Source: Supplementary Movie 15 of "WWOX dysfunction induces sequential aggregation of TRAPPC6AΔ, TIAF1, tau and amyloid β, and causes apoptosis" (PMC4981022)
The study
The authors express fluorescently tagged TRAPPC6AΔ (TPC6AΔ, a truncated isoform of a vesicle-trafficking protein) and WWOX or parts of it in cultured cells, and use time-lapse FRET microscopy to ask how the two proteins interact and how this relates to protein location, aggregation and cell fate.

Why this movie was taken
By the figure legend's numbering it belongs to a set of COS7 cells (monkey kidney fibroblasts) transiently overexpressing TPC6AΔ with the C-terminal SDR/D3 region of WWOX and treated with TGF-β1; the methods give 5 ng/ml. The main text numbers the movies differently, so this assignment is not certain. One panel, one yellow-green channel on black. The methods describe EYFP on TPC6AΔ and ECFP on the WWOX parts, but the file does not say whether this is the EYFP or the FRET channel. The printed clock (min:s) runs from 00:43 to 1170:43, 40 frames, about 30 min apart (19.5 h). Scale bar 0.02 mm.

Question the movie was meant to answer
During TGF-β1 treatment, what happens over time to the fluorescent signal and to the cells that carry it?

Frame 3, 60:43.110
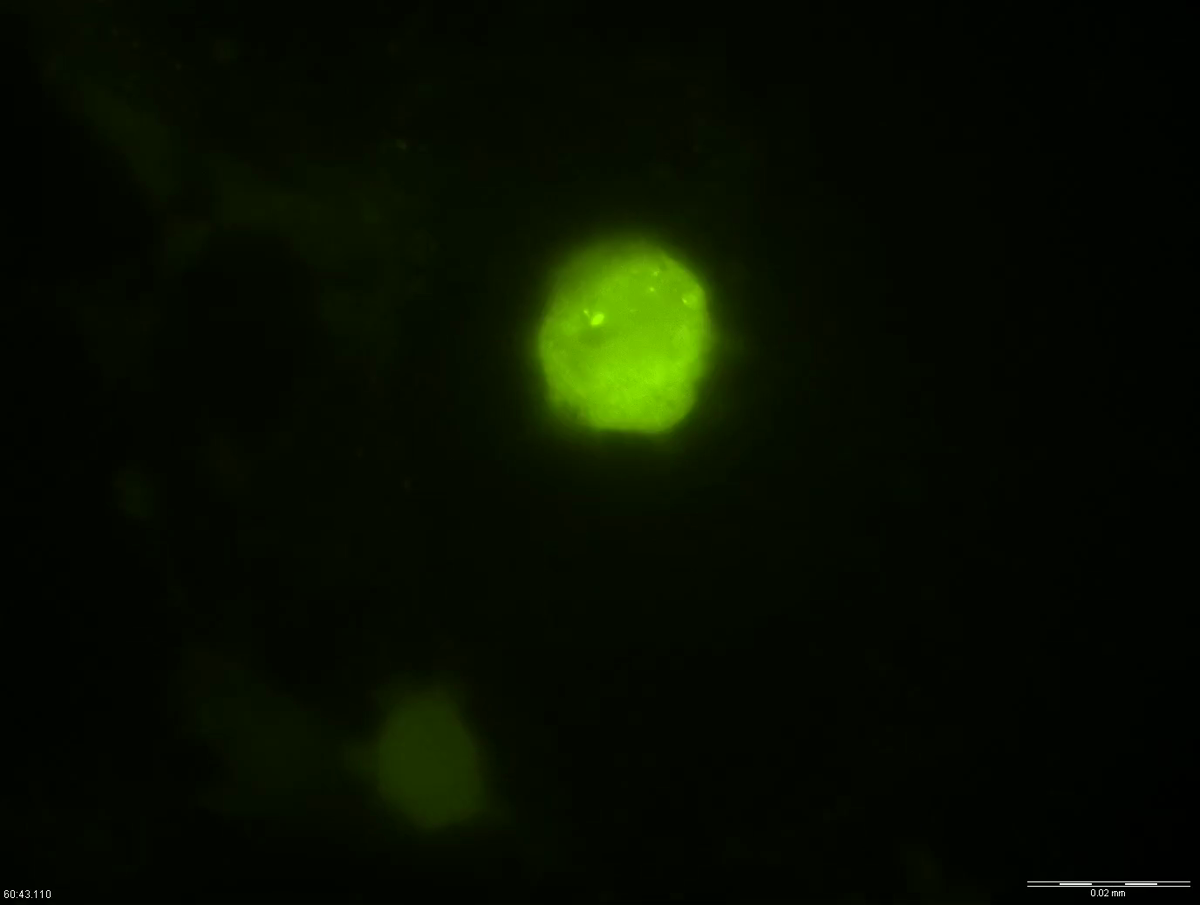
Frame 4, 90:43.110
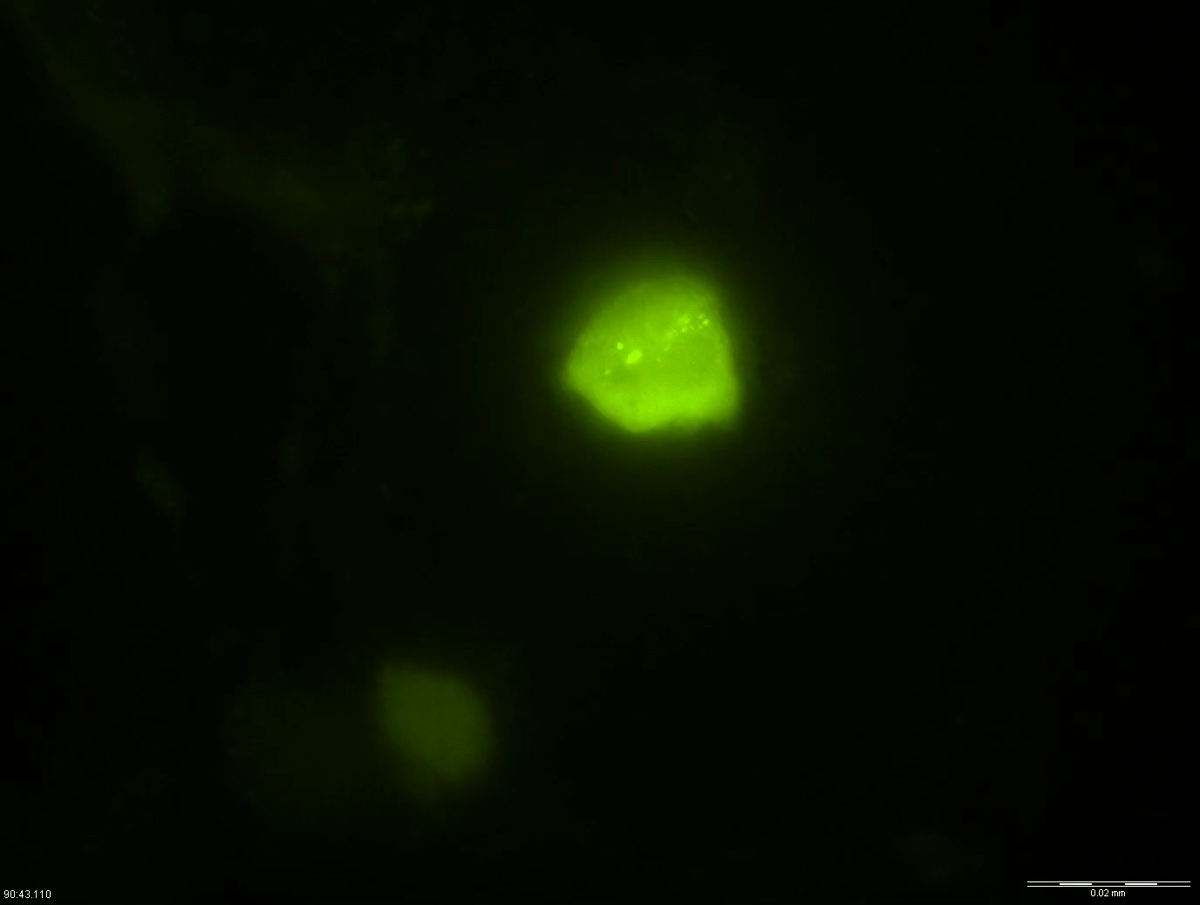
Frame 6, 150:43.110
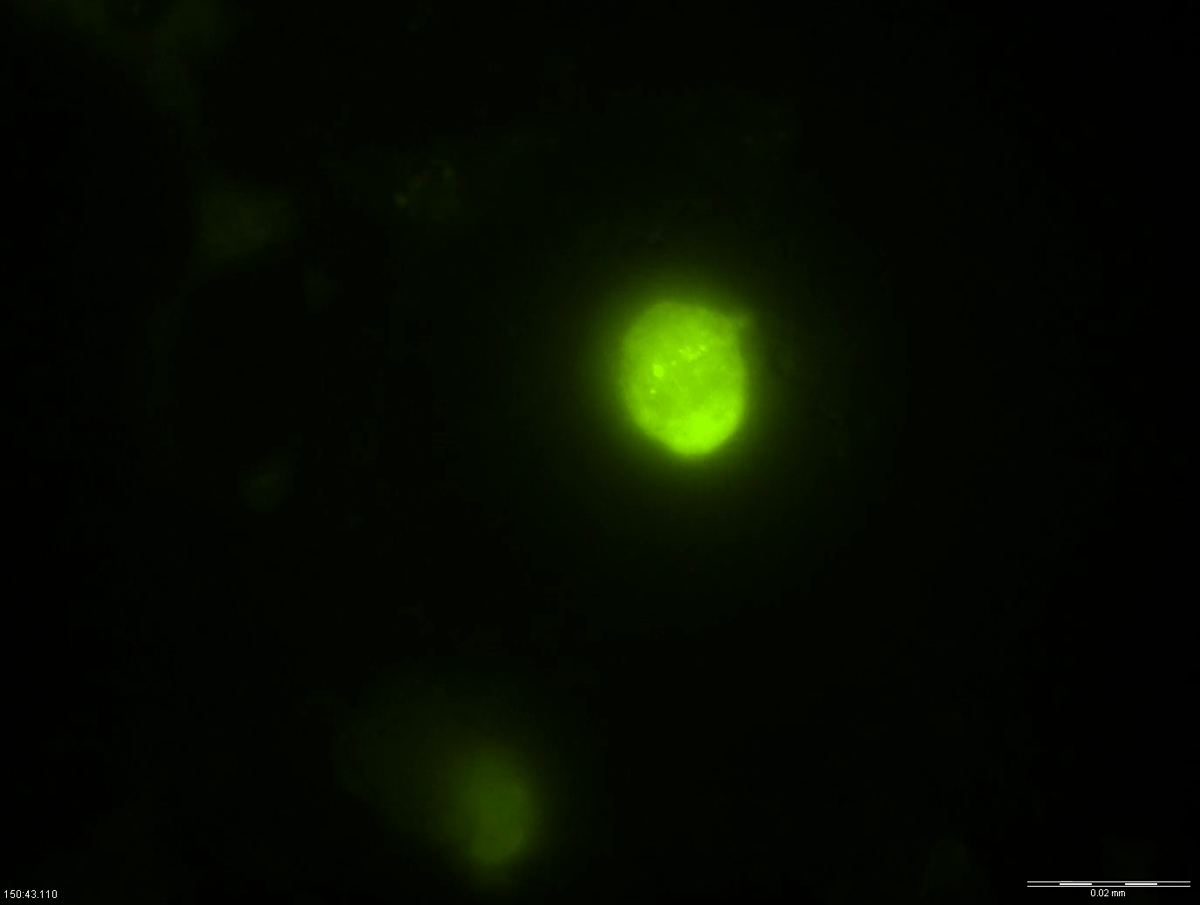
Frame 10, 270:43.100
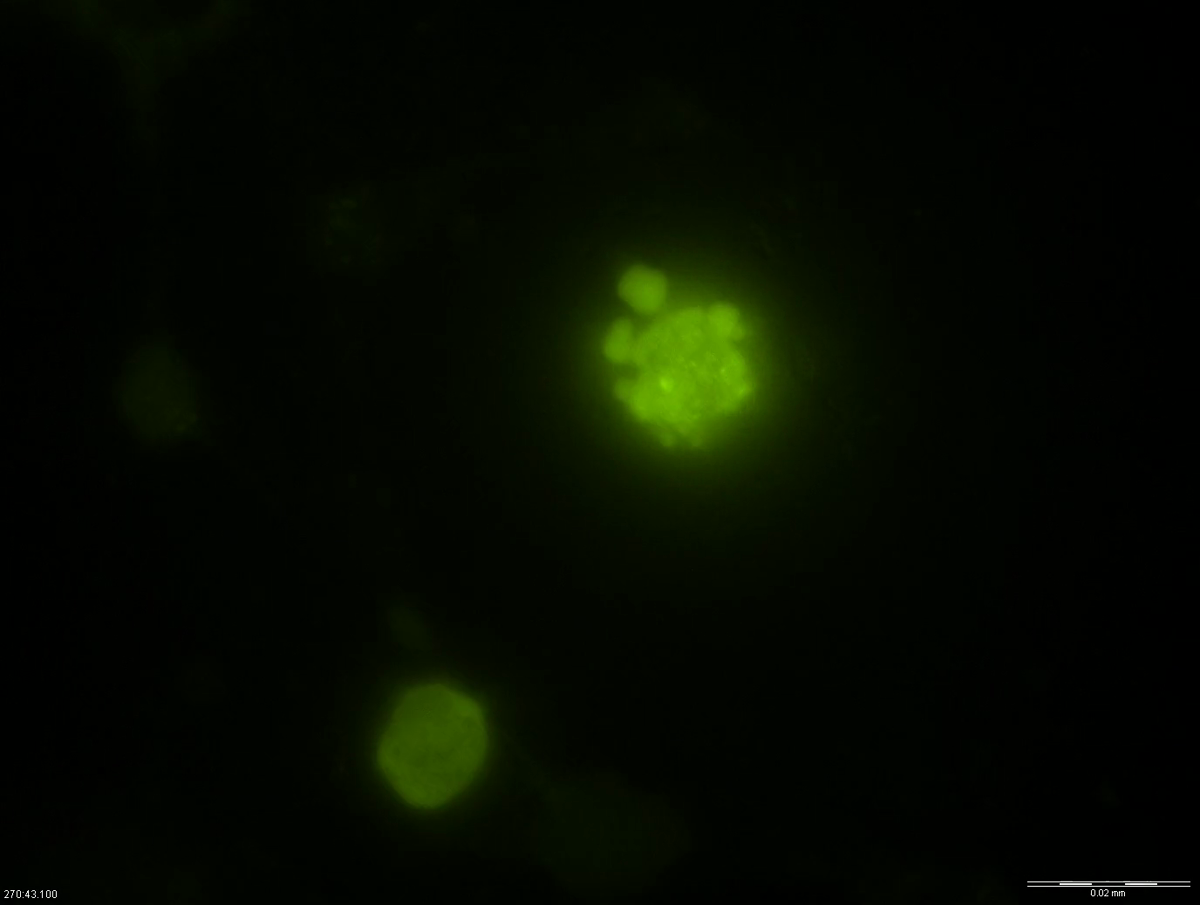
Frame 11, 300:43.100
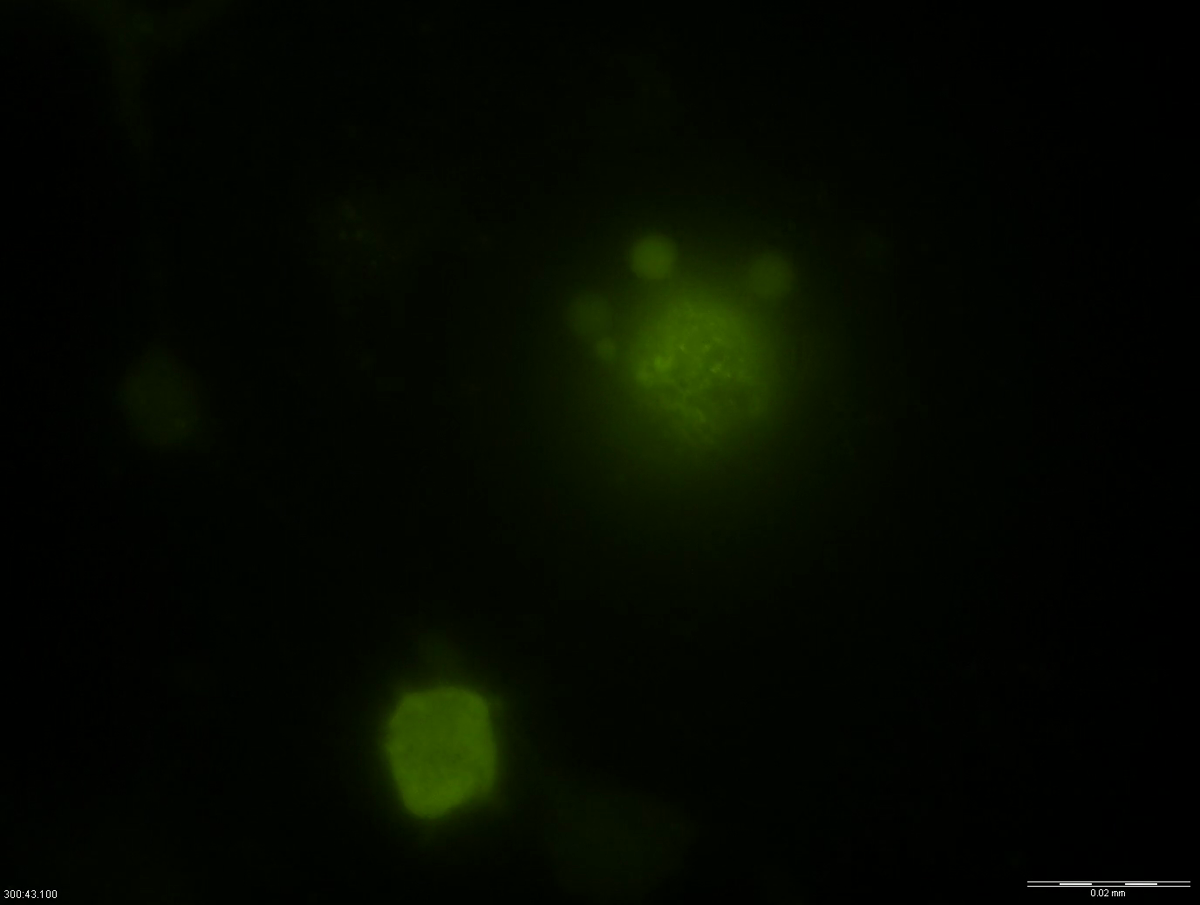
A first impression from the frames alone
One cell gains about five times its tagged-protein signal after it has rounded, while the central cell does not. The neighbour starts dim and ends as the brightest object, although its area changes little between about 270 and 450 min. Packing therefore cannot explain the rise, and the remnant does not brighten, so stronger illumination cannot either. Earlier notes record EYFP-TPC6AΔ rising in parallel. A rounded, stressed cell thus still makes the protein or has stopped degrading it. Transient expression is the ordinary explanation; blocked proteasome or autophagy clearance is the interesting one.

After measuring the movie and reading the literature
Transfected cell keeps filling with tagged protein
In one movie a dim transfected cell becomes about five to seven times brighter over 12 hours while its bright neighbour stays level and then bursts; a second dim cell also brightens, and single transfected cells are already known to accumulate a tagged protein at very different rates.

First, what could not be tested: no chase, no inhibitor, no EYFP-only control and no matched untreated field exist among the movies opened. The rise is seen; its cause is inferred.

The rise is real in one cell. In the main movie the lower cell's core brightness climbs 5.1-fold and its summed signal 4.7-fold between 60 and 780 min, with no growth of its outline over that interval and almost no saturation. Packing is not the cause, and the dead central remnant does not brighten in the main or EYFP channels, so the lamp is not either.

Three other movies show the same field in EYFP, ECFP and DIC. Directly excited EYFP rises 7.3-fold by segmentation and 7.5-fold in a fixed aperture, so there is more EYFP signal and not only more FRET. ECFP rises 1.3-fold by frame 9, then meets a display ceiling, so its later course is unknown. Figure 6b puts ECFP on TPC6AΔ and green on SDR/D3; the strong riser is then the WWOX fragment, though the Methods wording conflicts.

The contrast is weaker than the title says. The central cell lyses at 300 min, so most of the comparison is with a corpse. While both live (frames 3-9) the lower cell gains 78% in EYFP and the central cell nothing, after an early 37% step as it contracted. Of three followable cells with both tags, two rise: the companion gains in ECFP and EYFP after halo correction, although part of that is compaction. A pair at upper left rises in cyan only, so cyan alone is weak evidence. DIC shows the lower cell compact early but changing shape to about frame 20; the gain is mostly over by about frame 23, before it is a smooth sphere, and it blebs from frame 35.

The best explanation is ordinary: continued net accumulation of transiently expressed protein (about 80%). Single transfected cells mostly gain GFP linearly, with their own slopes and a high-producer subgroup, in suspension cells, and such traces do not separate synthesis from slower degradation. Against it, EYFP outpaces ECFP, which leaves impaired clearance possible; and a field labelled untreated declines, though its construct differs.

The paper's text and figures that I read use the central cell and do not report this neighbour. A caution: the central cell's donor image is clipped as displayed until lysis, and the plotted FRETc fall coincides with lysis.

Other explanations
1. Blocked proteasome or autophagic clearance: about 8%. For: EYFP outpaces ECFP, which would fit stabilisation of one protein. Against: no direct evidence, and gain largely ends before the cell becomes a smooth sphere. Not excluded; no turnover was measured.
2. TGF-β1 or stress raising CMV-driven expression: about 6%. For: the field labelled no TGF-β1 does not rise. Against: unmatched field and construct; the central treated cell stays level after frame 2.
3. EYFP brightness change (pH, chloride, maturation) without more protein: about 3% as sole cause. For: ECFP rises less before clipping. Against: 7x is larger than expected (inference) and ECFP also rises.
4. FRET increase only: about 2%. Main is probably the raw FRET image, but directly excited EYFP rises more, and main = 0.51 ECFP + 0.81 EYFP fits the lower cell with R2 0.995. The coefficients differ for the central cell (0.73/0.79 before, 1.11/0.46 after lysis), so the fit does not rule out cell-specific FRET.
5. Packing, focus, illumination or display scaling: about 1% as main cause; display clipping does hide late ECFP.

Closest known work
Nearest: PMC5775383 (opened), CHO-S cells tracked singly after transient GFP transfection; mostly linear gain, cell-specific slopes, high-producer subgroup. Same: one cell accumulates far more than others, in cells kept in suspension. Differs: lipoplexes, plain GFP, no TGF-β1, no later death. What is left as new: only that the riser later dies here, in 1 cell.
PMC6288153 (opened): single-cell eGFP after mRNA transfection, pronounced variability; mRNA and protein degradation rates not separable from one reporter. Same: heterogeneity, and the limit on reading turnover from a rise. Differs: mRNA, HuH7.
PMC5864757 (opened): same group's COS7 time-lapse FRET method; passages read do not address such a rise.
PMC5386674 (title and abstract opening only): bubbling death on WWOX-complex overexpression; about death, not accumulation.

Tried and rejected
Lamp or gain drift: remnant does not brighten in EYFP or main; its ECFP mean creeps up about 10% from frame 13 to 30, far too little. Packing: area and sum. Segmentation artefact: fixed apertures agree. Saturation through frame 27: negligible in main and EYFP, serious in ECFP. Pure FRET gain: EYFP rises by itself. 'Only one cell rises': rejected after halo correction. Companion segmentation in the main channel failed because of the bright cell's halo; companion values after frame 28 are not used, since the halo correction breaks down when the cells touch (frame 34 gives EYFP -2). Frames 1, 2, 7 and 8 not used as baselines: the lower cell touches the frame edge or is cut by it. Movie 5 as control: not matched. Searches for reporter gain before death and CMV stress induction gave nothing closer in the titles and openings returned.

